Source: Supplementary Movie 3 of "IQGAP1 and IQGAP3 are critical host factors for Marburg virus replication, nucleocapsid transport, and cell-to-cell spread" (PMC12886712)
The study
The authors ask what the three human IQGAP scaffold proteins, which help regulate the actin cytoskeleton, do during Marburg virus infection of the human hepatoma cell line Huh-7. They use GFP-tagged IQGAPs and knockout cell clones.

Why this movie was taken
It is one of three live-cell movies, apparently one per IQGAP, accompanying fixed-cell images of where the GFP-tagged proteins sit. By order this one should be GFP-IQGAP3; the caption does not say. Huh-7 cells were infected with recombinant Marburg virus carrying VP30-RFP (red, labels viral nucleocapsids and also inclusion bodies) and transfected with GFP-IQGAP (green). Single enlarged view, widefield microscope, 63x oil objective. The white circle and line appear to be a tracked spot and its whole path from tracking software, drawn in every frame; the paper does not explain them. Printed clock 0 to 7.556 s, 19 frames, about 0.42 s apart. Scale bar 0.5 µm.

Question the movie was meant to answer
Where is the GFP-IQGAP signal relative to nucleocapsids in the cytosol over time?

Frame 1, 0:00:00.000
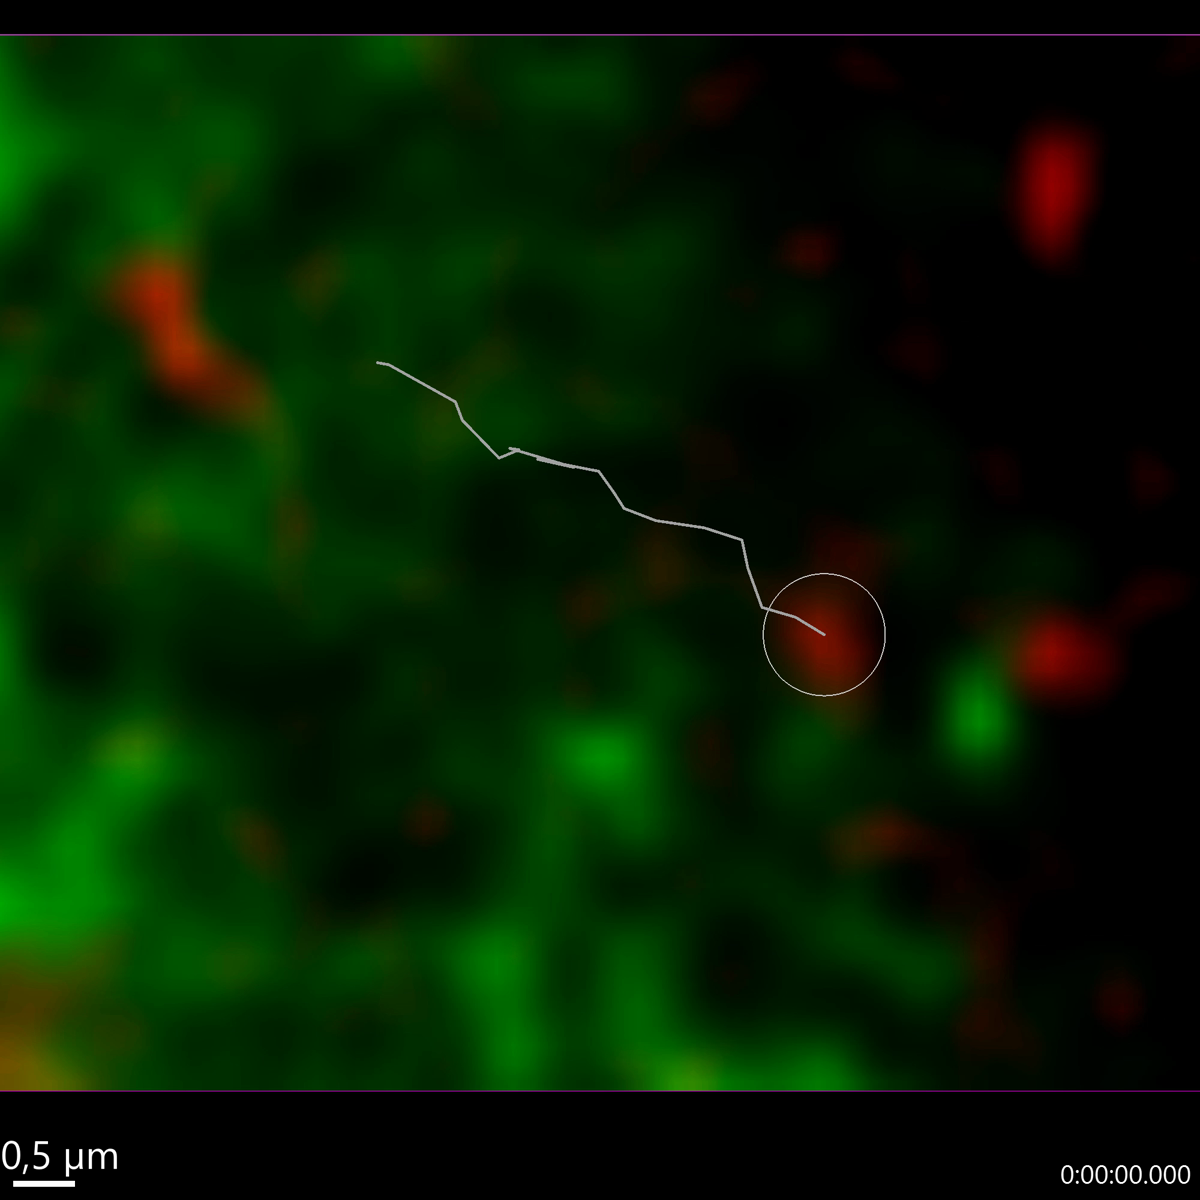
Marburg virus packs its RNA genome into rod-shaped nucleocapsids about 0.8 µm long (PMC3217011), built from NP and partner proteins including VP30. From other work, nucleocapsids assemble in inclusion bodies, then travel through the cytosol by actin polymerization to the plasma membrane, where VP40 helps them bud. IQGAPs bind actin filaments and interact with Cdc42/Rac1 and actin-nucleation factors, and IQGAP1 has been seen as a comet-like trail at the rear of moving Marburg nucleocapsids (PMC4199773). So GFP-IQGAP, probably IQGAP3 here, could either ride on a nucleocapsid or be laid down behind it, and the two need different tests.

At the start, several VP30-RFP bodies are dispersed in the cytosol, some short and elongated as expected of single nucleocapsids; the longer, bent one could be two together. GFP-IQGAP forms an uneven cytosolic meshwork with brighter patches, fading on one side, perhaps where the cell thins or ends. The tracked nucleocapsid lies in this GFP-poor zone with little signal over its body, only a faint patch beside one end. Another has a bright IQGAP spot beside it, adjacent rather than merged; widefield blur and one time point cannot separate association from chance. The predrawn track predicts roughly 4 µm of travel toward GFP-richer cytoplasm, about 0.6 µm/s net, suggesting active transport, though no movement is visible yet.

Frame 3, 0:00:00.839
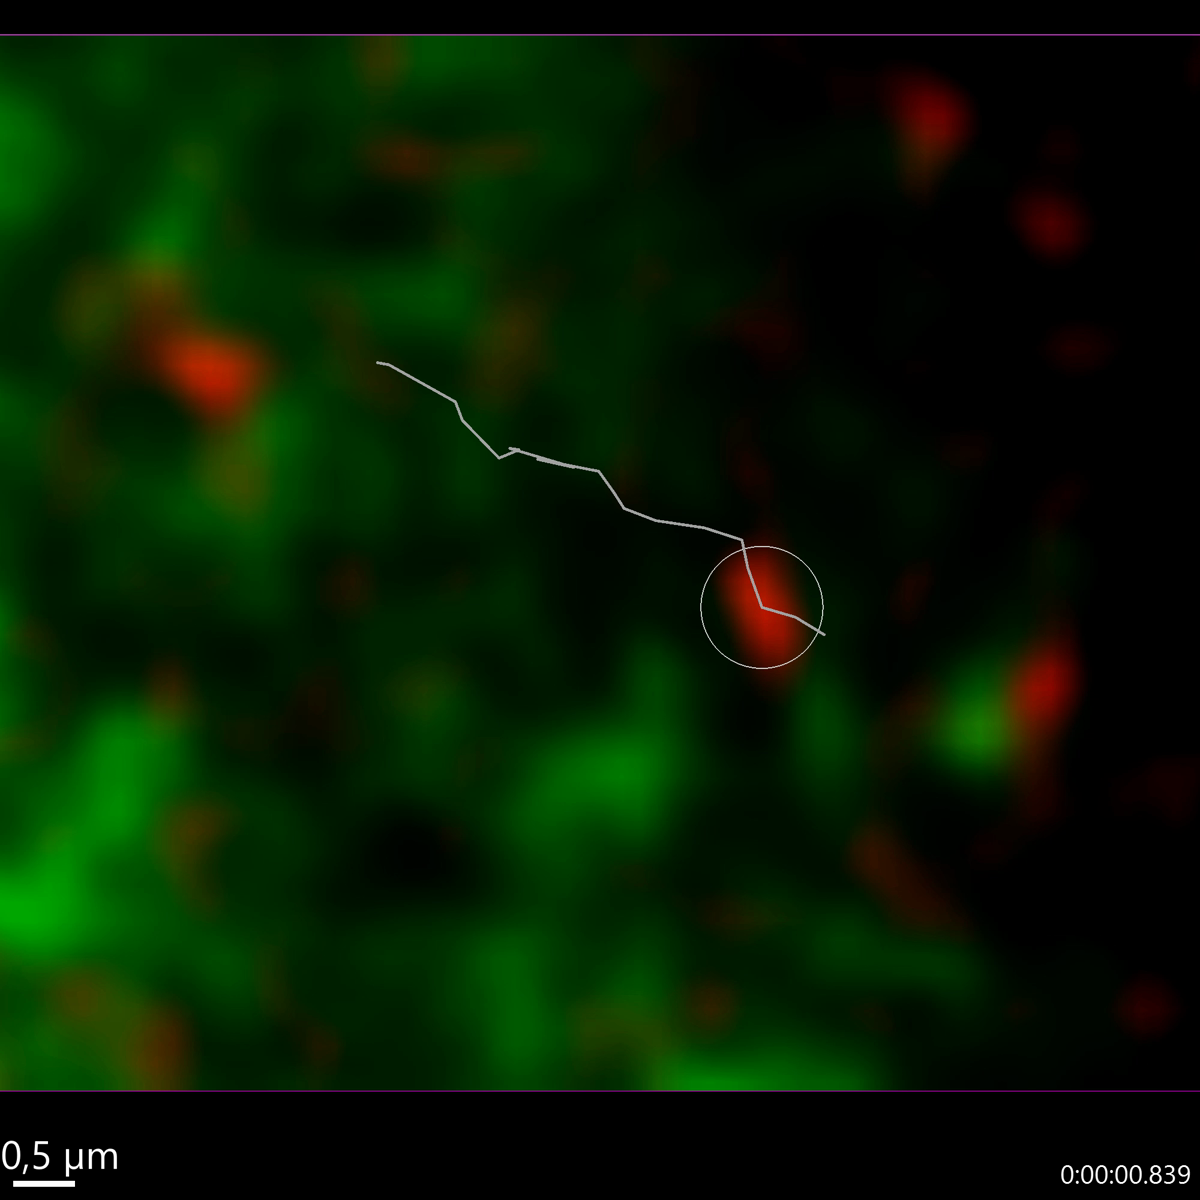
The tracked nucleocapsid is now moving: it advances about 0.55 µm in 0.84 s in two similar steps, roughly 0.65 µm/s, toward GFP-richer cytoplasm. Steady, directed steps fit actin-driven transport better than diffusion, though actin is unlabelled. Its VP30-RFP signal sharpens into a tilted rod, probably as it comes into focus. The rod lies oblique to the path just travelled but aligned with the next leg of the track, so it may be turning.

GFP-IQGAP does not visibly ride on it: the faint patch stays almost in place near its rear end. That could be IQGAP on actin left behind, or unrelated cytosolic signal.

The other nucleocapsid reorients while keeping its bright IQGAP spot alongside. This persistence makes chance overlap less likely, but with so little displacement it cannot show co-transport. The long, bent body briefly resolves into two, supporting the idea of two nucleocapsids close together.

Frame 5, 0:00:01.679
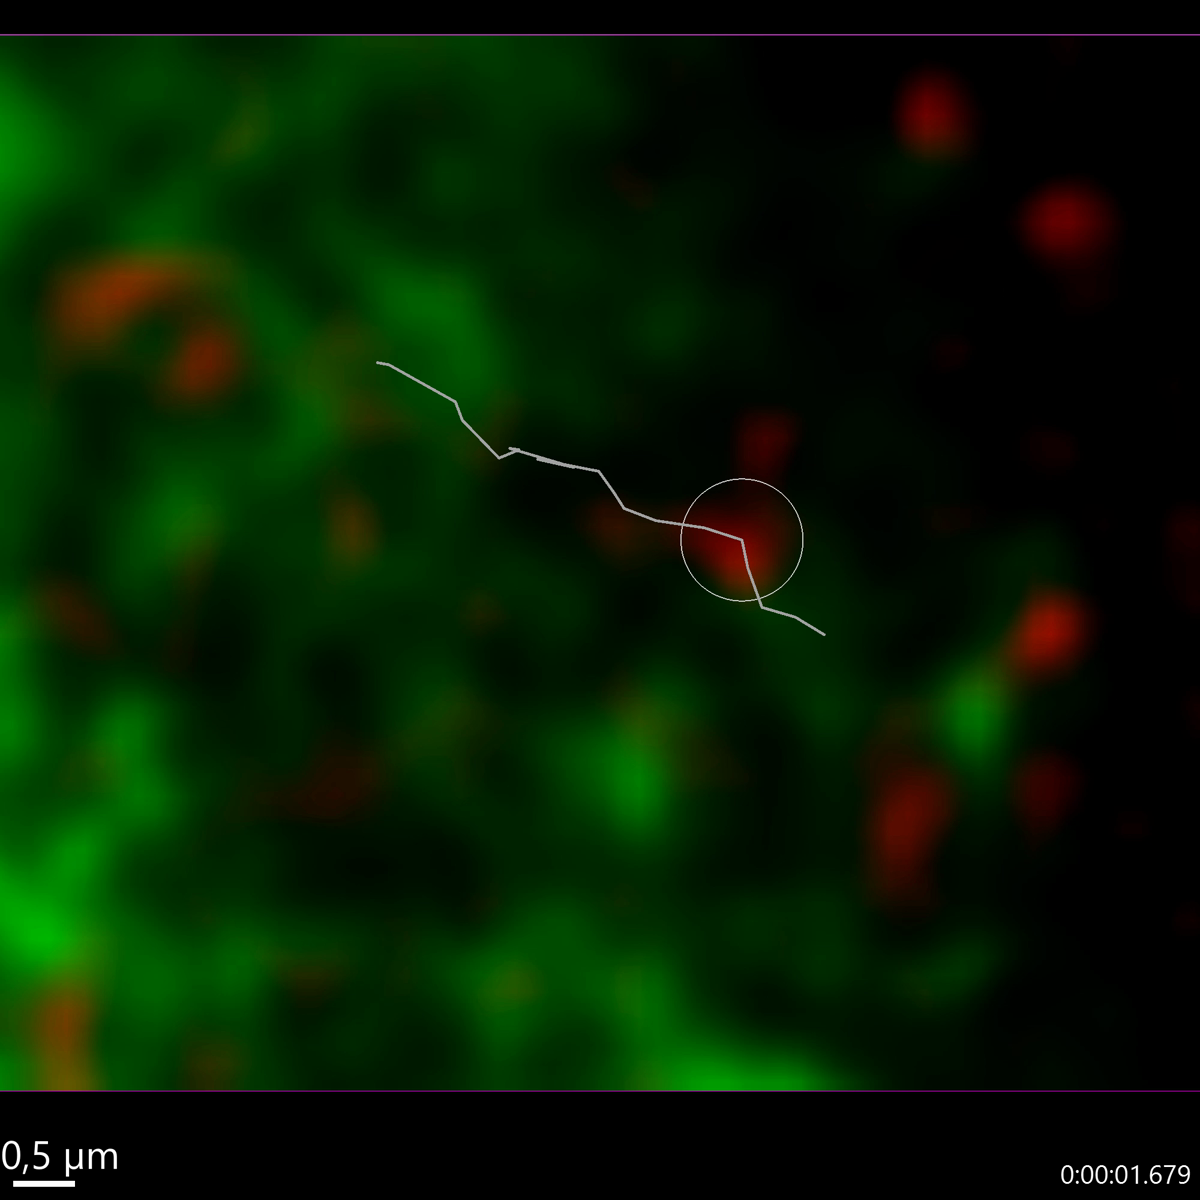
The tracked nucleocapsid keeps its pace but has turned, covering about 0.57 µm in 0.84 s (about 0.7 µm/s), first faster and then slower as it nears the next bend. This leg runs roughly along the rod's long axis, supporting the earlier suggestion that it was turning. That fits a force pushing from one end, as an actin tail would, though actin is unseen. Its VP30-RFP signal then dims and broadens, probably because the rod tilts or leaves focus; loss of VP30 would be unlikely this fast. Faint VP30 signals nearby make its outline less certain.

No GFP-IQGAP spot rides on the nucleocapsid. The faint patch behind it instead spreads onto the first half micrometre of path just vacated, where GFP has roughly doubled since the start. That could be the beginning of an IQGAP trail on actin left behind, but the rise is small and the meshwork fluctuates by similar amounts elsewhere.

The neighbouring nucleocapsid's VP30 signal shifts up to 0.4 µm, then holds, while its IQGAP spot barely moves. IQGAP now touches one end rather than its side, so polar contact is possible, but co-transport is still not shown.

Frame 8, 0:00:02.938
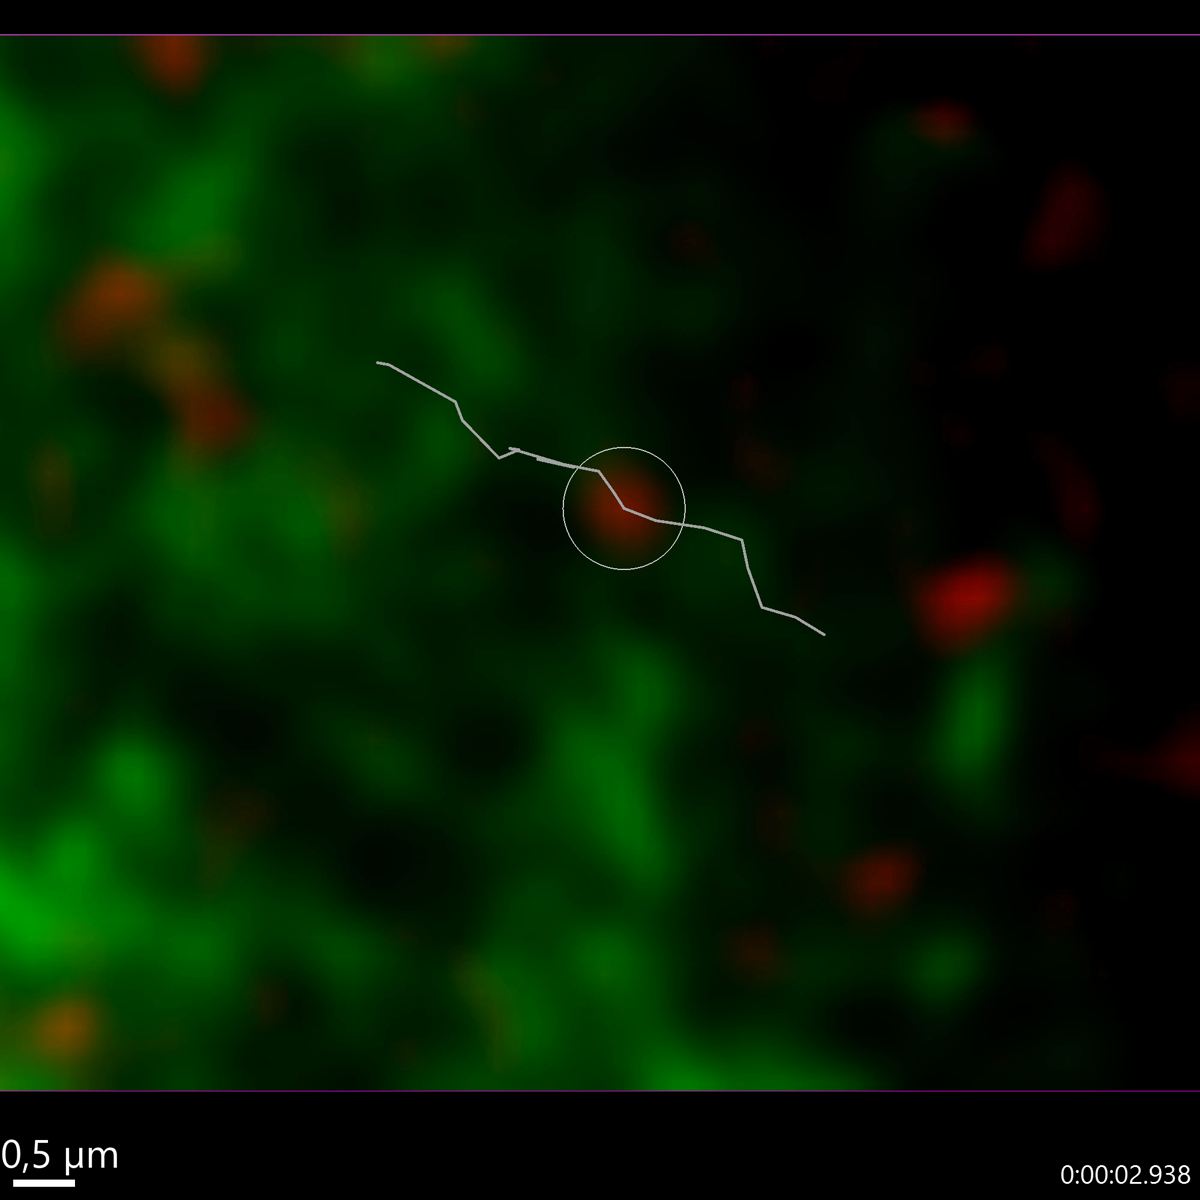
The tracked nucleocapsid has entered its straightest and fastest run so far, covering about 1 µm in 1.26 s (0.8 µm/s), quickest mid-run and slower toward the next bend. Its VP30-RFP rod lies along this path at first, then dims and rounds into a spot. Several other VP30 bodies dim at the same moment, so a focus shift is likelier than a change in this particle alone. Continued motion along its long axis supports a push from behind, as expected of actin polymerization, although the filaments remain unseen.

GFP-IQGAP stays off the body but now rises behind it. On the path crossed roughly 1 s earlier, the signal reaches two to three times its level before the nucleocapsid passed, as a faint band more than half a micrometre behind the rod. Signal that comes up only after passage is what IQGAP binding to a newly made actin tail would give, though it is still no brighter than the general meshwork.

The neighbouring nucleocapsid argues against stable attachment to its IQGAP spot. Its VP30 signal, if it is the same particle throughout, separates from the spot while dim, then brightens, shifted about 0.7 µm and reoriented, while the spot stays in place. A faint GFP strand briefly links the spot to a dim GFP patch that was already nearby, and neither follows the rod, suggesting transient contact or coincidental proximity.

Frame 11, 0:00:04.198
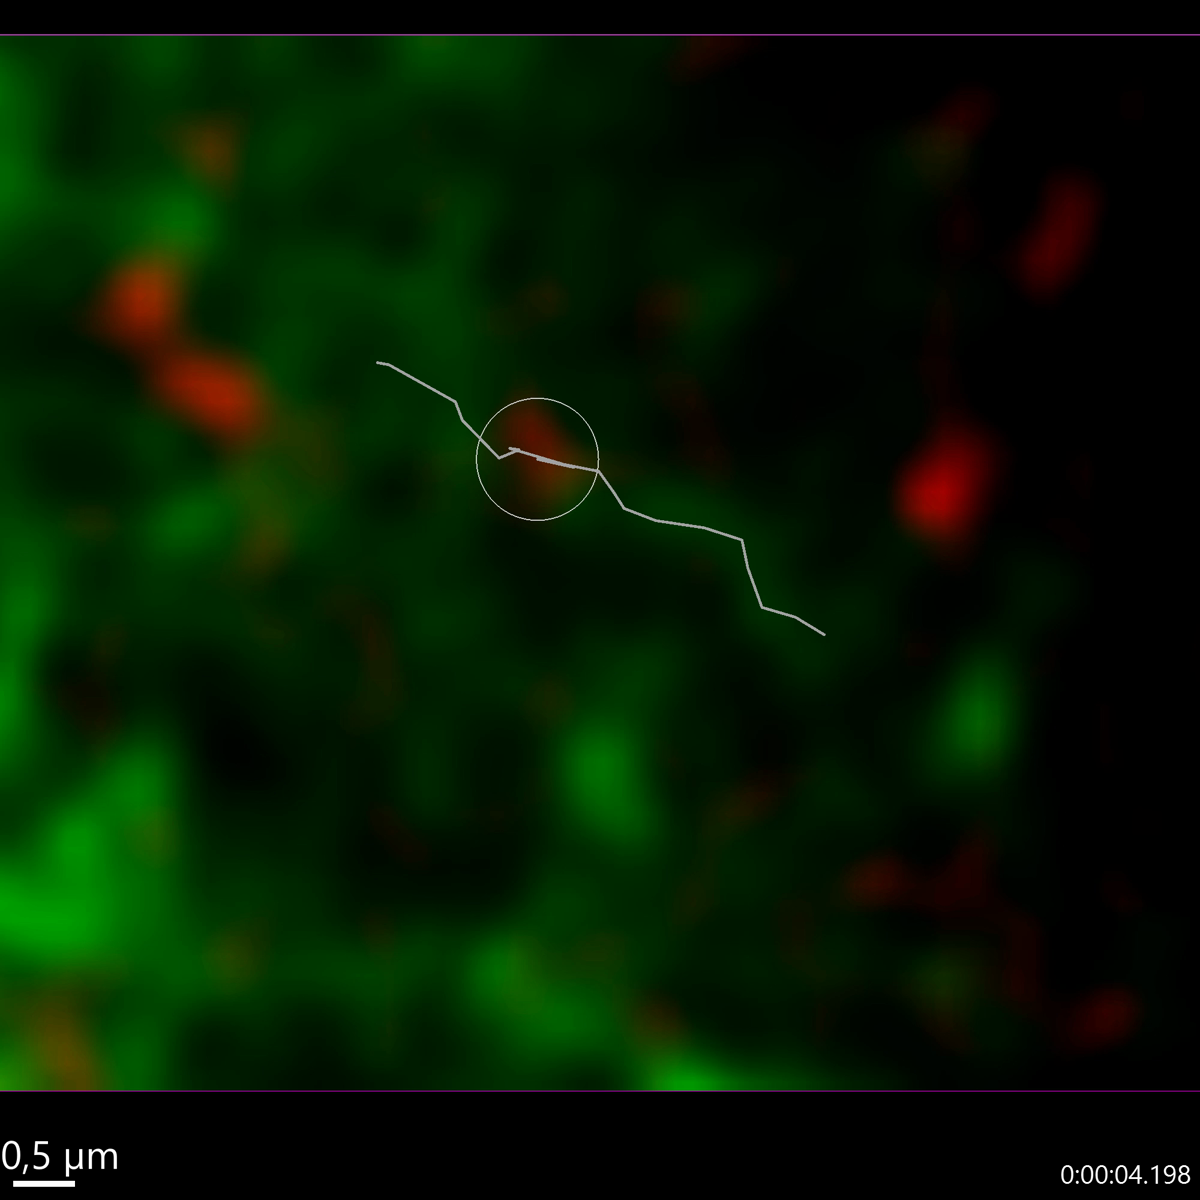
The tracked nucleocapsid now has a GFP-IQGAP trail: a faint band follows the bends of the path it has already travelled, where signal was low before it passed. The band is strongest about 1–1.5 µm behind, and the earliest stretch already begins to fade, so the trail is advancing rather than marking a fixed track. IQGAP on a short-lived actin tail explains this well and agrees with the IQGAP1 trails reported behind Marburg nucleocapsids (PMC4199773); actin itself is unlabelled. The body, now at the edge of GFP-richer cytoplasm, carries no lasting spot of its own.

The nucleocapsid slows for a turn and then surges, covering only about 0.37 µm over 0.84 s, then about 0.5 µm in the next 0.42 s (about 1.2 µm/s). Before the surge its VP30-RFP signal stretches along the new heading, so reorientation again precedes movement along the long axis; afterwards it looks tilted across the path. This stop-turn-go pattern fits an intermittent push from polymerizing actin, although rocking or a focus change could distort individual steps.

The neighbouring nucleocapsid, if the same particle throughout, zigzags to a position about 1 µm farther from its former IQGAP spot, which stays put. That strengthens the case against stable attachment there, though not against brief contact.

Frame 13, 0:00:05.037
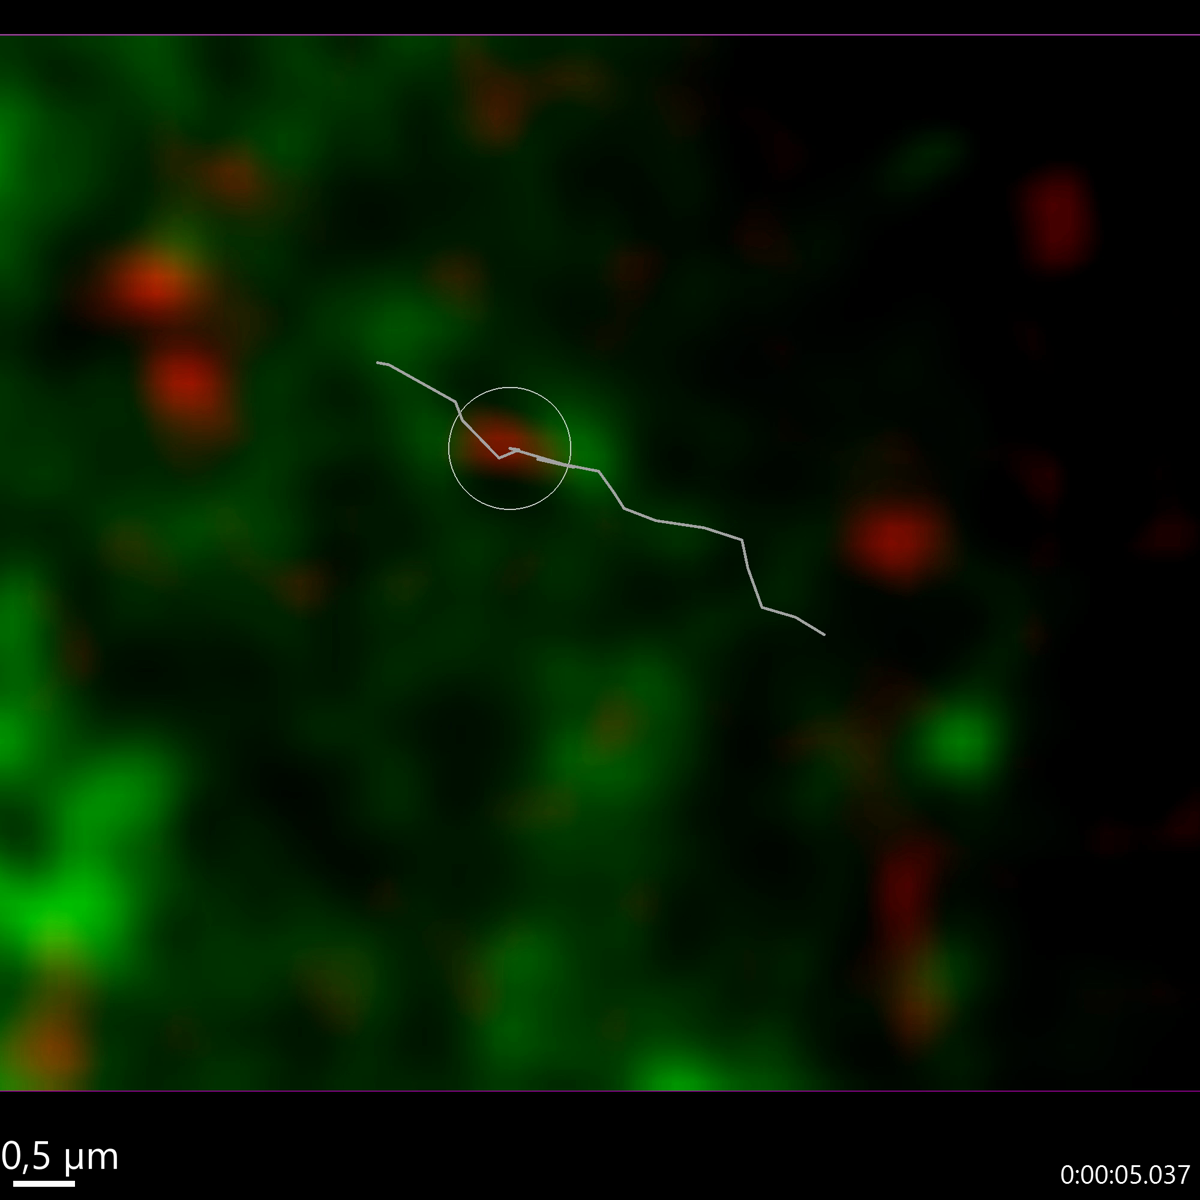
The tracked nucleocapsid has almost stalled, gaining only about 0.23 µm net in 0.84 s. The track steps back about 0.3 µm and then forward about 0.55 µm, but the VP30-RFP signal nearly vanishes at the backward step and its faint remnant stays close to the previous position. That reversal is therefore probably a tracking error while the rod is tilted or out of focus. The rod then reappears brighter, lying roughly along its recent path, which fits recovery of focus or orientation rather than loss and regain of VP30.

The GFP-IQGAP trail brightens sharply at its front. A distinct patch, more than twice the earlier signal at that place, forms on the path crossed about 0.8–1 s before, roughly half a micrometre behind the rod's centre, adjacent to the VP30 rather than merged. It joins the fainter band farther back, while the oldest stretch keeps fading. Its place and timing extend the trail, so IQGAP on a rear actin tail is now likelier than a chance brightening of the meshwork. Such a deposit should stay behind when the rod moves on, so failure to ride along would not argue against it.

The neighbouring nucleocapsid takes two steps of about 0.5–0.6 µm in different directions, while its former IQGAP spot barely shifts, again arguing against stable attachment.

